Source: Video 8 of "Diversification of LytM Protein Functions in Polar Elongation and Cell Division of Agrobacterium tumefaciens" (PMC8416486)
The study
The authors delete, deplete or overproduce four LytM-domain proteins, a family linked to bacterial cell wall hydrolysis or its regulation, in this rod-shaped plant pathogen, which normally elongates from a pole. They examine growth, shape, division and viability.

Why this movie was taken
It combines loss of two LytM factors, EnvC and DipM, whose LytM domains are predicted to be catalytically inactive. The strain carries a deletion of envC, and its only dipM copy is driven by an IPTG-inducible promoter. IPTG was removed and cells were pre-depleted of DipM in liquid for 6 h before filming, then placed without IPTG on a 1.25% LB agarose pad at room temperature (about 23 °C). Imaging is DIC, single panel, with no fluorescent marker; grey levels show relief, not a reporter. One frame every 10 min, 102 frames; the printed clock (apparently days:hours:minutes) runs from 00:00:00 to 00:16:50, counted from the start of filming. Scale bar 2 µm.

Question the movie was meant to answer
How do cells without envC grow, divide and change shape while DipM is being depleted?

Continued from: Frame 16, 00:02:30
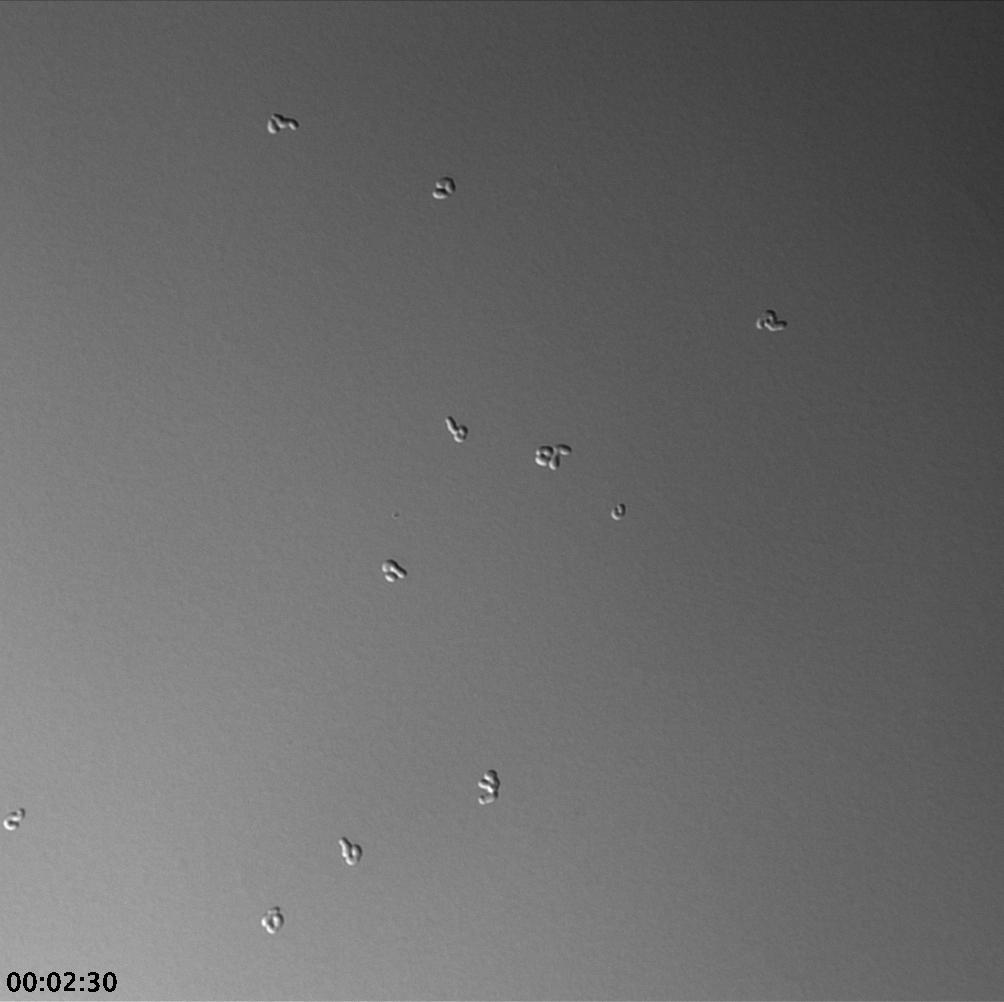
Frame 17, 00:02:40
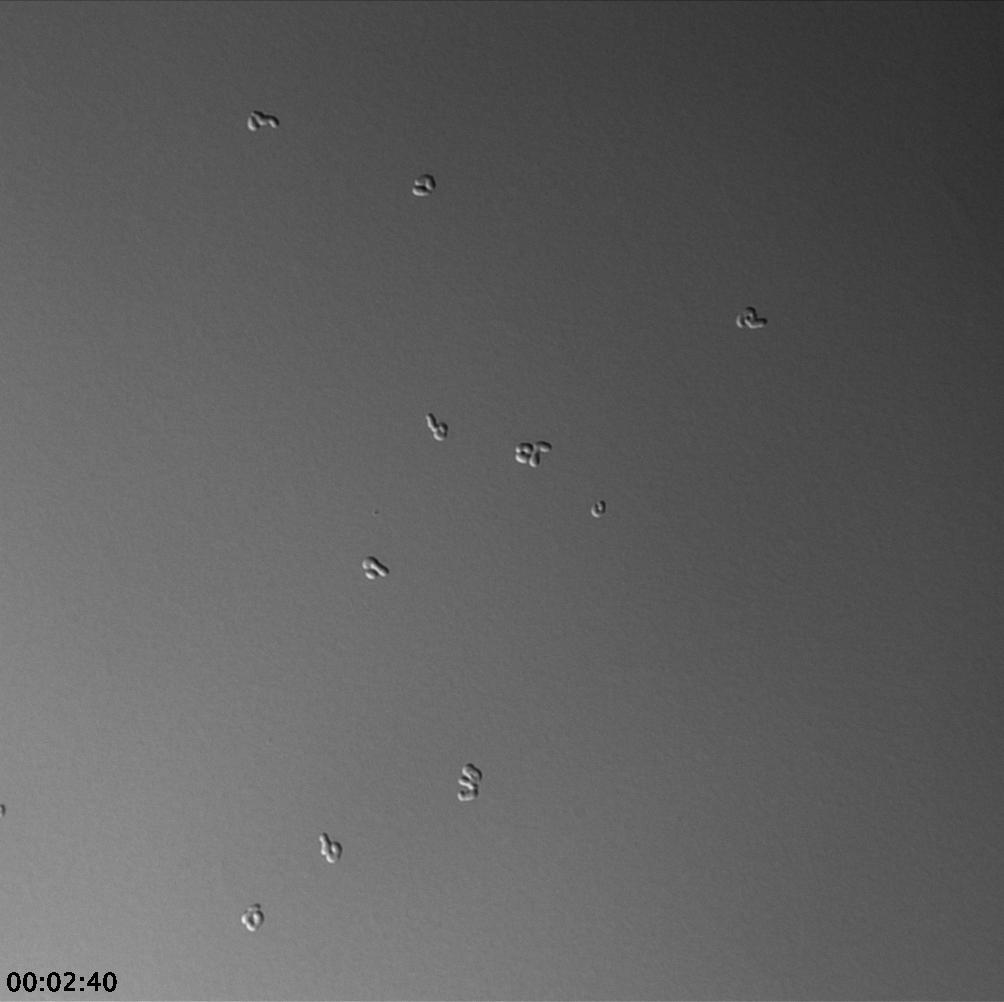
The multi-lobed group near the bottom of the field rearranges suddenly in these ten minutes: its upper bent end swings outward, its lobes spread into a more open S and the area it covers jumps by about 15%. The other groups change by a few per cent at most and stay equally sharp, so this is a real movement and not a focus change. Like the foldings before 2 h 20 min, it fits growth stress released when a septum or other link partly gives way, though a growing daughter pushing past its neighbour could look similar. The lobes still touch, so any cutting is incomplete or the daughters are simply crowded.

Elsewhere the narrow arms beside rounded bodies keep their angles, and no cell lyses. The left-edge cell has almost left view through the shared drift and has not been lost to lysis.

Continued contact still fits poor separation without EnvC and with little DipM, but daughters on agarose also stay crowded after a completed division, so contact alone does not prove a shared wall.

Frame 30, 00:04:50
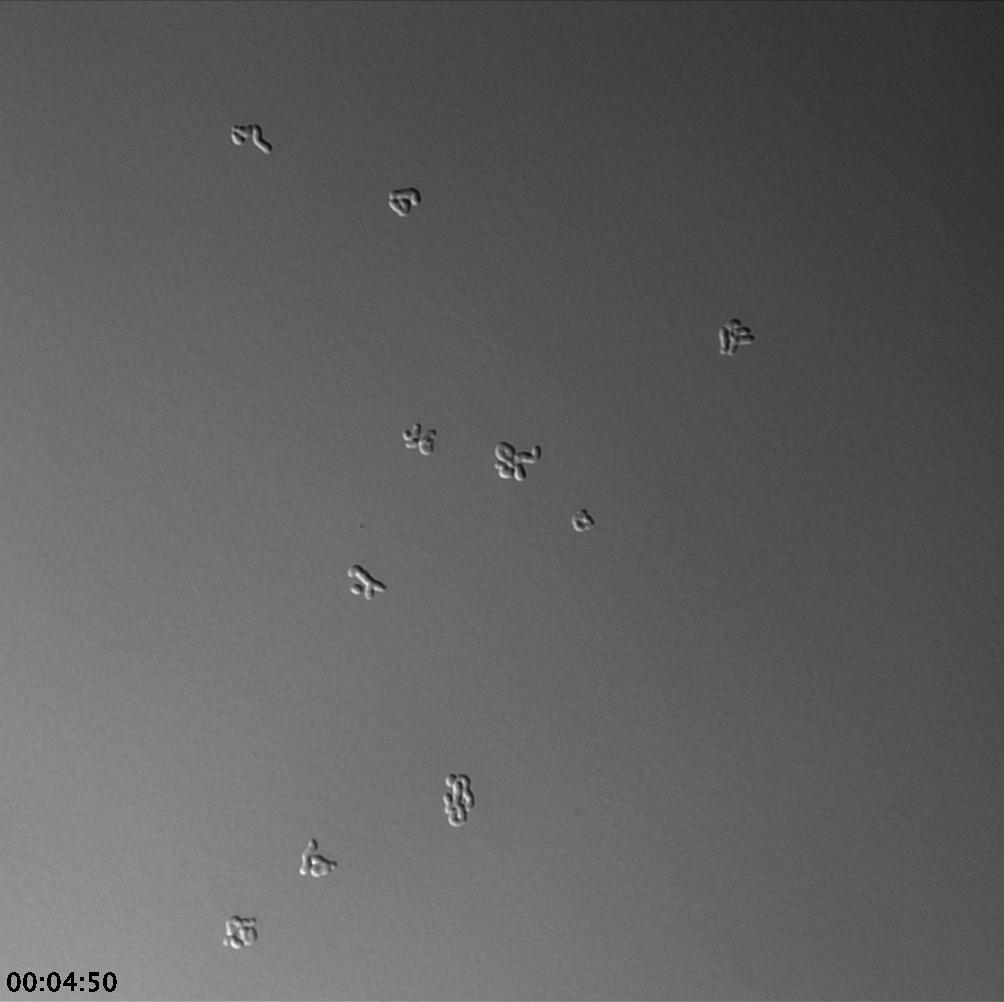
The cells keep making wall, but they add it in several directions and come apart poorly, so they become branched clusters instead of pairs of straight rods. Area rises about 1.7-fold in this interval, a doubling time near 3 h, so overall growth is far from blocked. The multi-lobed group near the bottom lengthens by roughly 40% and adds lobes.

The pair left of mid-field is most telling. Its longer rod forks at one end by 3 h 40 min, and both prongs persist, giving a Y. In other work, *A. tumefaciens* lacking the pole protein PopZ branches when a growth pole widens and splits in two (PMC5686542), so a fork at a tip suggests a divided growth zone, though a daughter joined at an angle could look alike. The pair's short partner does not lengthen, and a clear gap opens around it by about 4 h 50 min as the rod grows away. It may be a released daughter, the first good candidate for separation, although a thin link remains possible.

The upper-right group and the narrow-armed group near the bottom also gain arms, the latter around a broad body. Poorly controlled septal hydrolysis probably leaves most divisions unfinished and lets synthesis start at extra sites. No lysis is visible.

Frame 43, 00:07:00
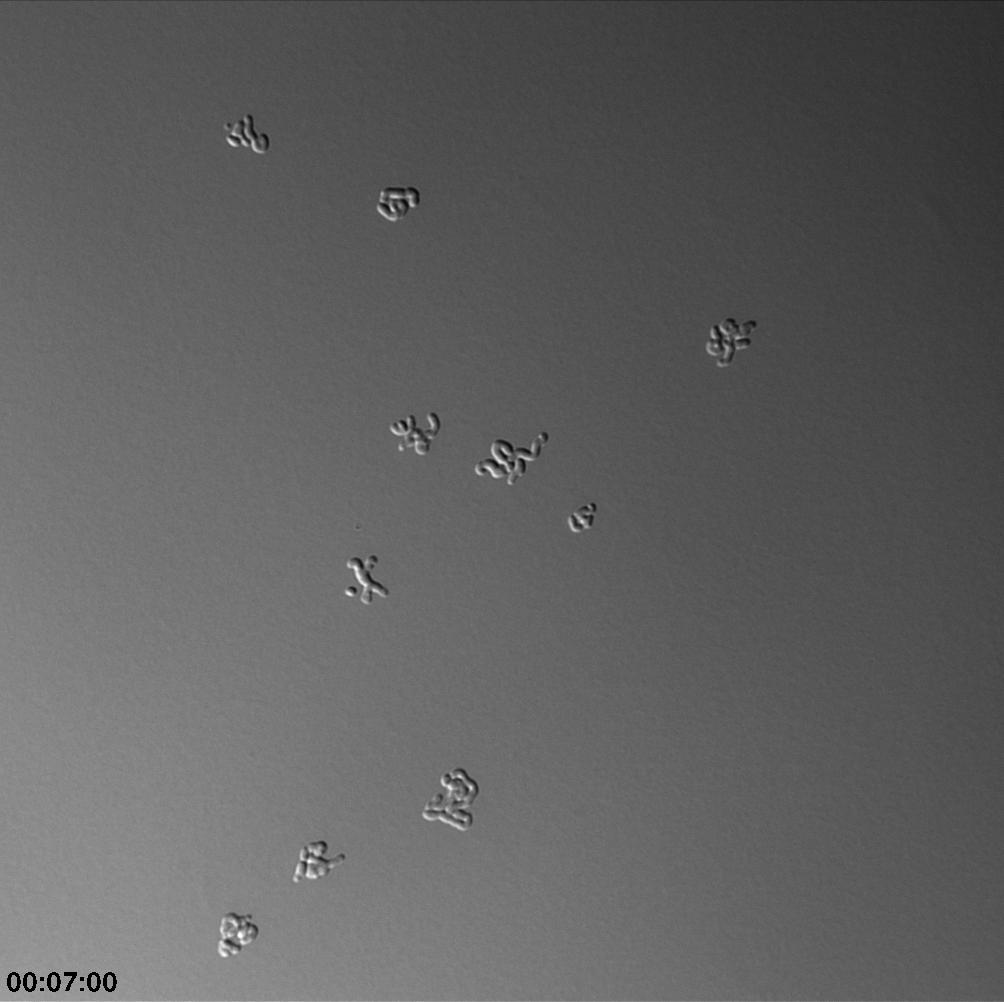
The cells continue to build wall at several sites, and no group has burst. The Y-shaped cell left of mid-field is the clearest case: a small bump appears beside its upper end by about 5 h 10 min and steadily enlarges into a fourth lobe, making an X. Gradual outgrowth from the side of an existing body favours a new polar-like growth zone, although an attached daughter tilting into view could look similar.

The small rounded body beside this cell, once the shorter half of the same pair, stays apart by a clear gap and does not grow while its former partner lengthens and branches. Low DipM without EnvC probably impairs separation rather than abolishing it, and this daughter may lack something it needs to grow.

In the multi-lobed group, rod-like parts swing outward from about 5 h 40 min, probably pushed by growth and held at one end. In the large group just right of mid-field, the arms lengthen into wavy chains with notches and a knob-like tip, suggesting that constrictions still begin but often fail to finish.

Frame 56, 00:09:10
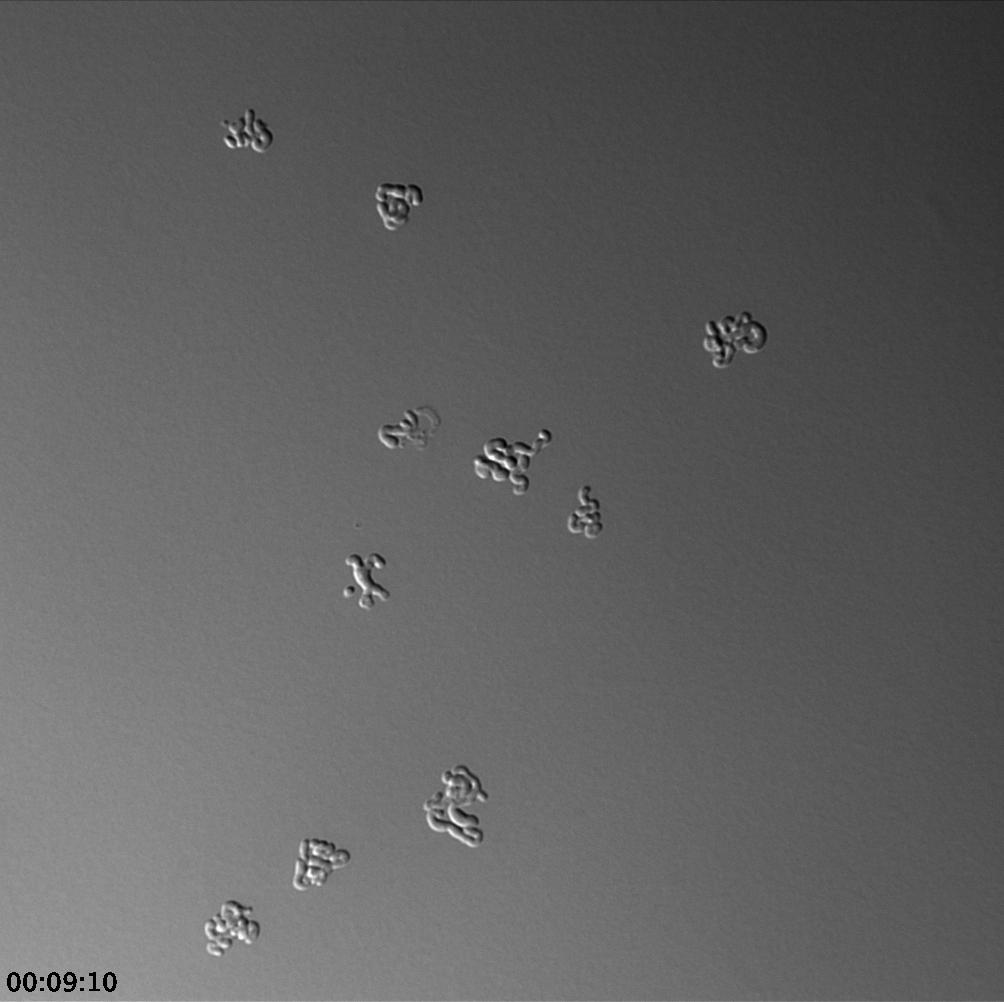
The first lysis of the movie occurs here: in the branched group just left of mid-field, one part loses its relief between about 8 h and 8 h 30 min, leaving a thin, rounded outline that persists. The cytoplasm has probably leaked out through a broken envelope, leaving an emptied ghost, because neighbouring groups stay sharp. A likely cause is hydrolysis outpacing repair at a weak septum or branch, though the frames do not show where it broke.

The lobes on the group's other side keep their relief, so they were probably already sealed from the burst part. Some clusters therefore contain closed compartments that remain stuck together, rather than one branched cytoplasm.

Elsewhere growth continues. The small group right of centre extends a knobbly arm, the upper-right arms thicken into a curved lobe, and the X-shaped cell's ends become bulbous, suggesting that wall is added without good width control. The mid-field arm's terminal knob rounds up on a narrow neck, as an off-centre constriction would, but has not clearly detached.

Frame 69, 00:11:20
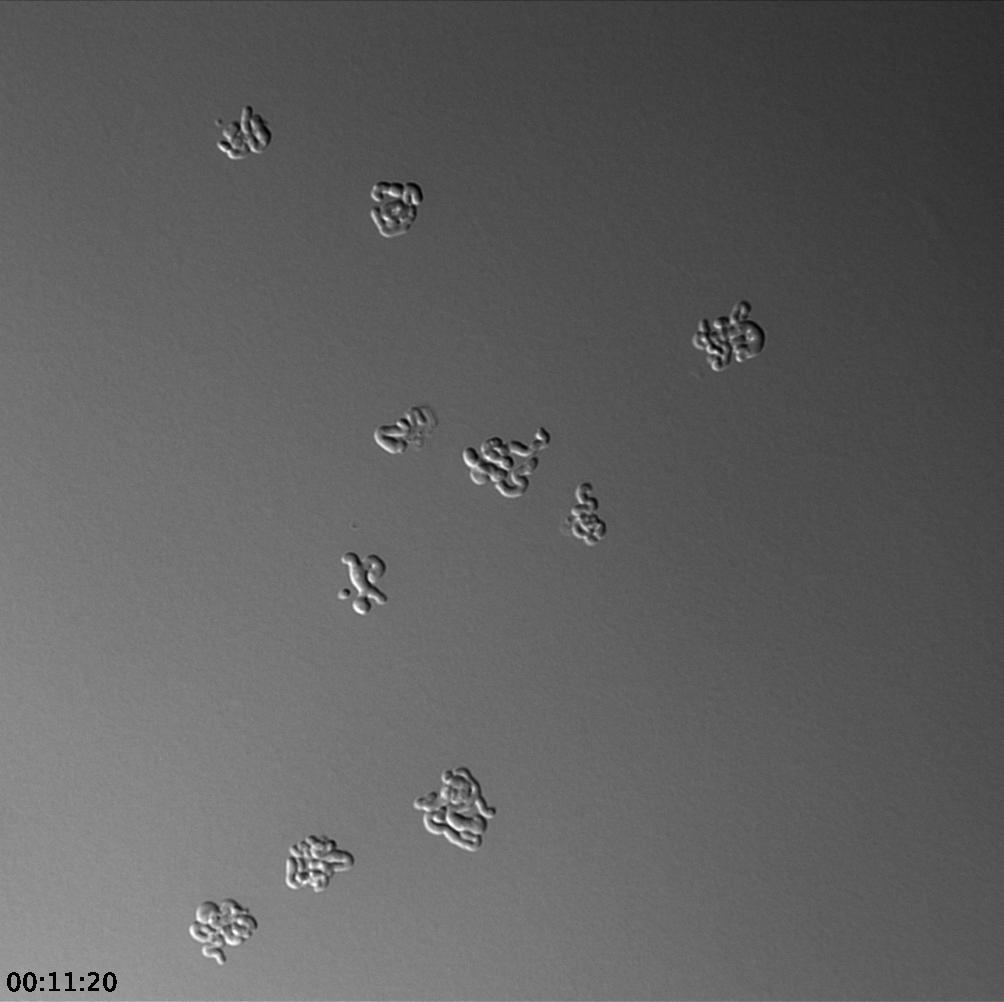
A second lysis probably happens in this interval, while the surviving compartments keep building wall. In the small group right of centre, a faint, flattened outline appears on one side by about 10 h 20 min and persists as weak debris, whereas the adjoining lobes keep their relief. As in the first burst, one compartment seems to have emptied without draining its neighbours, so at least some septa had sealed the cytoplasm even though the cells stayed together. Next to the older ghost, the surviving lobes thicken and lengthen, so they are still growing.

Elsewhere, growth takes two forms. Narrow arms extend from both sides of the multi-lobed group near the bottom, while lobes of the X-shaped cell and the lowest group round up and widen. Wall synthesis at pole-like tips could make the arms; dispersed synthesis or locally weakened wall could make the bulbs. The small body beside the X has not visibly grown, so it may lack DNA or be dormant.

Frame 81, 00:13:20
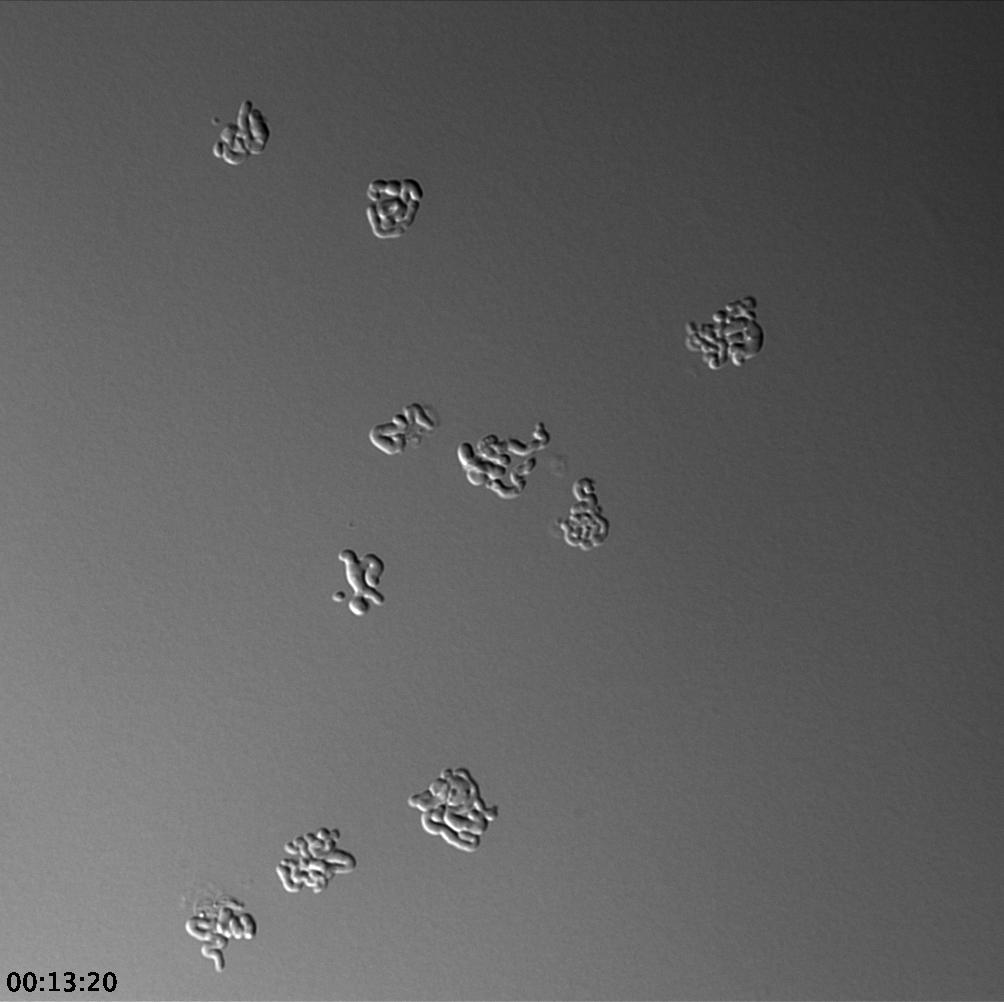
A third lysis occurs, much faster than growth: in the lowest group, the broad rounded lobes on the upper side collapse within a single ten-minute step, by 11 h 30 min, leaving a faint outline and granular debris that persist. This group was rounding up and widening before it burst, which fits a weakened wall: at the same turgor, a wider cell puts more tension on its wall. Its other lobes and wavy arm keep their relief and go on growing, so they were probably sealed off.

Around 13 h, small debris appears between the mid-field group and the group right of centre, then fades to a smear. One of them may have lost a small compartment, but the source is unclear.

Surviving groups keep growing. The one right of centre adds compact lobes and expands by about 40%, the fastest here, and the upper-right arm becomes knobbly, as repeated incomplete constrictions might make it. The X-shaped cell gains only about 10% in area over the same two hours, mostly by thickening, so its growth is slow but not stopped.

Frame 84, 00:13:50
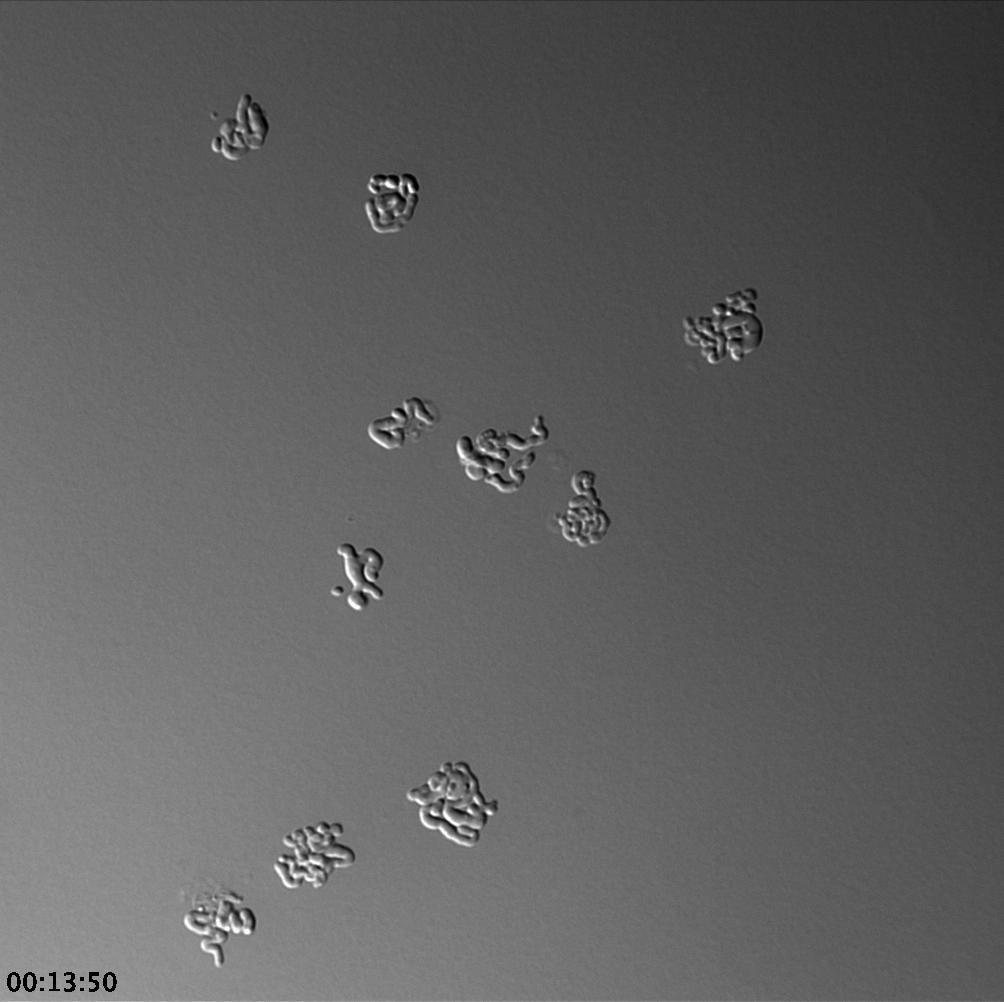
The surviving compartments hold their turgor and keep growing where they are most active, with no new lysis and no clear separation over these 30 min. The small group right of centre covers about 7% more area, and the middle of the three groups near the bottom about 5% more; the other clusters change too little to resolve. The rounded end lobe of the group right of centre broadens and turns knobbly over several successive frames, which fits outgrowth at more than one point, as elsewhere in these clusters.

The smear between the mid-field group and the group right of centre keeps fading until it is barely visible, as expected if soluble or finely dispersed cell contents are spreading away. By contrast, the granular debris beside the lowest group and the outline of the first ghost persist, probably because larger envelope fragments disperse less easily. The lobes beside both remains stay sharp, further support that they were sealed off before their neighbours burst.

The X-shaped cell shows no growth that can be resolved in this time, consistent with its slow thickening so far.

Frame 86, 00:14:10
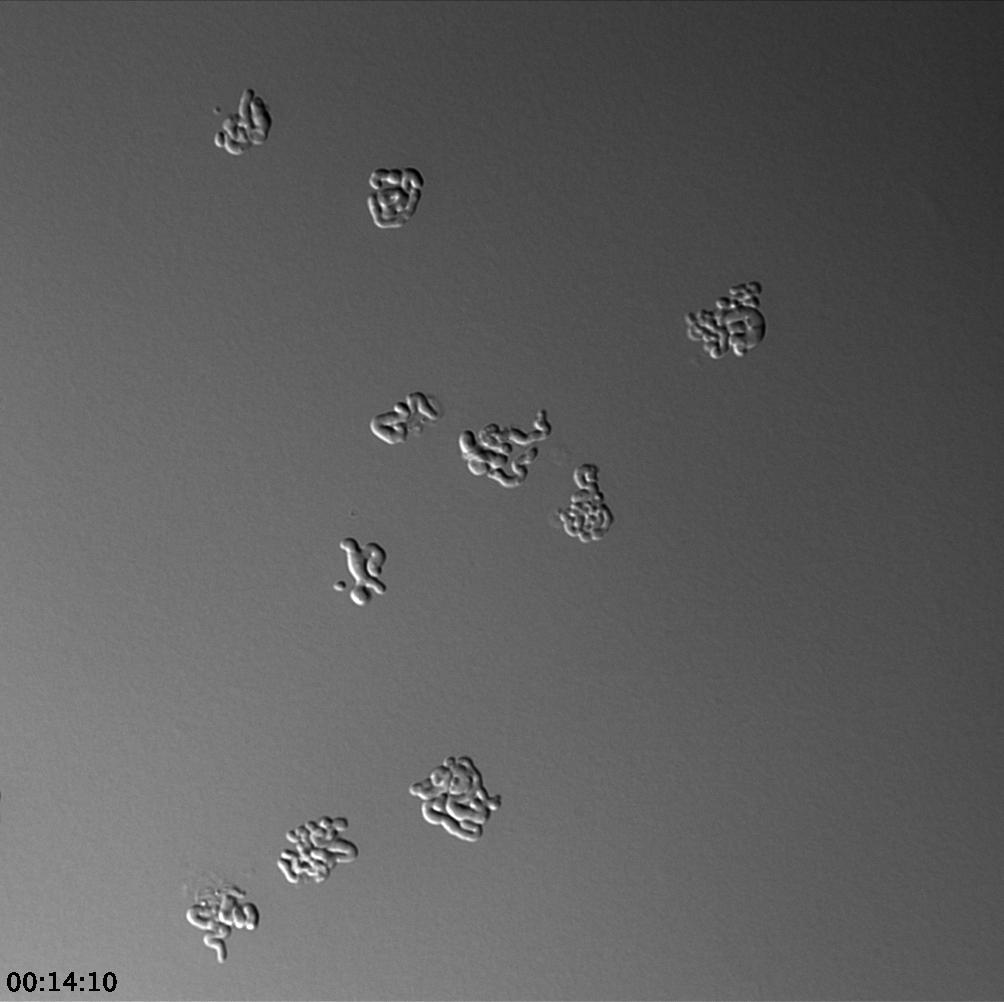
The surviving compartments hold their turgor for another 20 min, with no new lysis or separation. Growth is small in this time: most clusters change by 4% or less, and the group right of centre gains about 5%. All keep their arms and bulbs as the field drifts together, and an edge of what is probably the left-edge cell is just coming back into view.

The end lobe of the group right of centre keeps the breadth it had gained by 13 h 50 min, with a knobbly outer side, so that change was growth and not a passing focus effect. Several small tips on one lobe fit wall synthesis starting at extra sites. The X-shaped cell and the small body beside it show no resolvable change.

Lobes beside the ghost and the granular debris stay sharp, so losing a neighbour has not quickly spread into failure of the rest of the cluster. The bursts so far look like local, sporadic wall failures, while most reshaping between them needs hours to see.

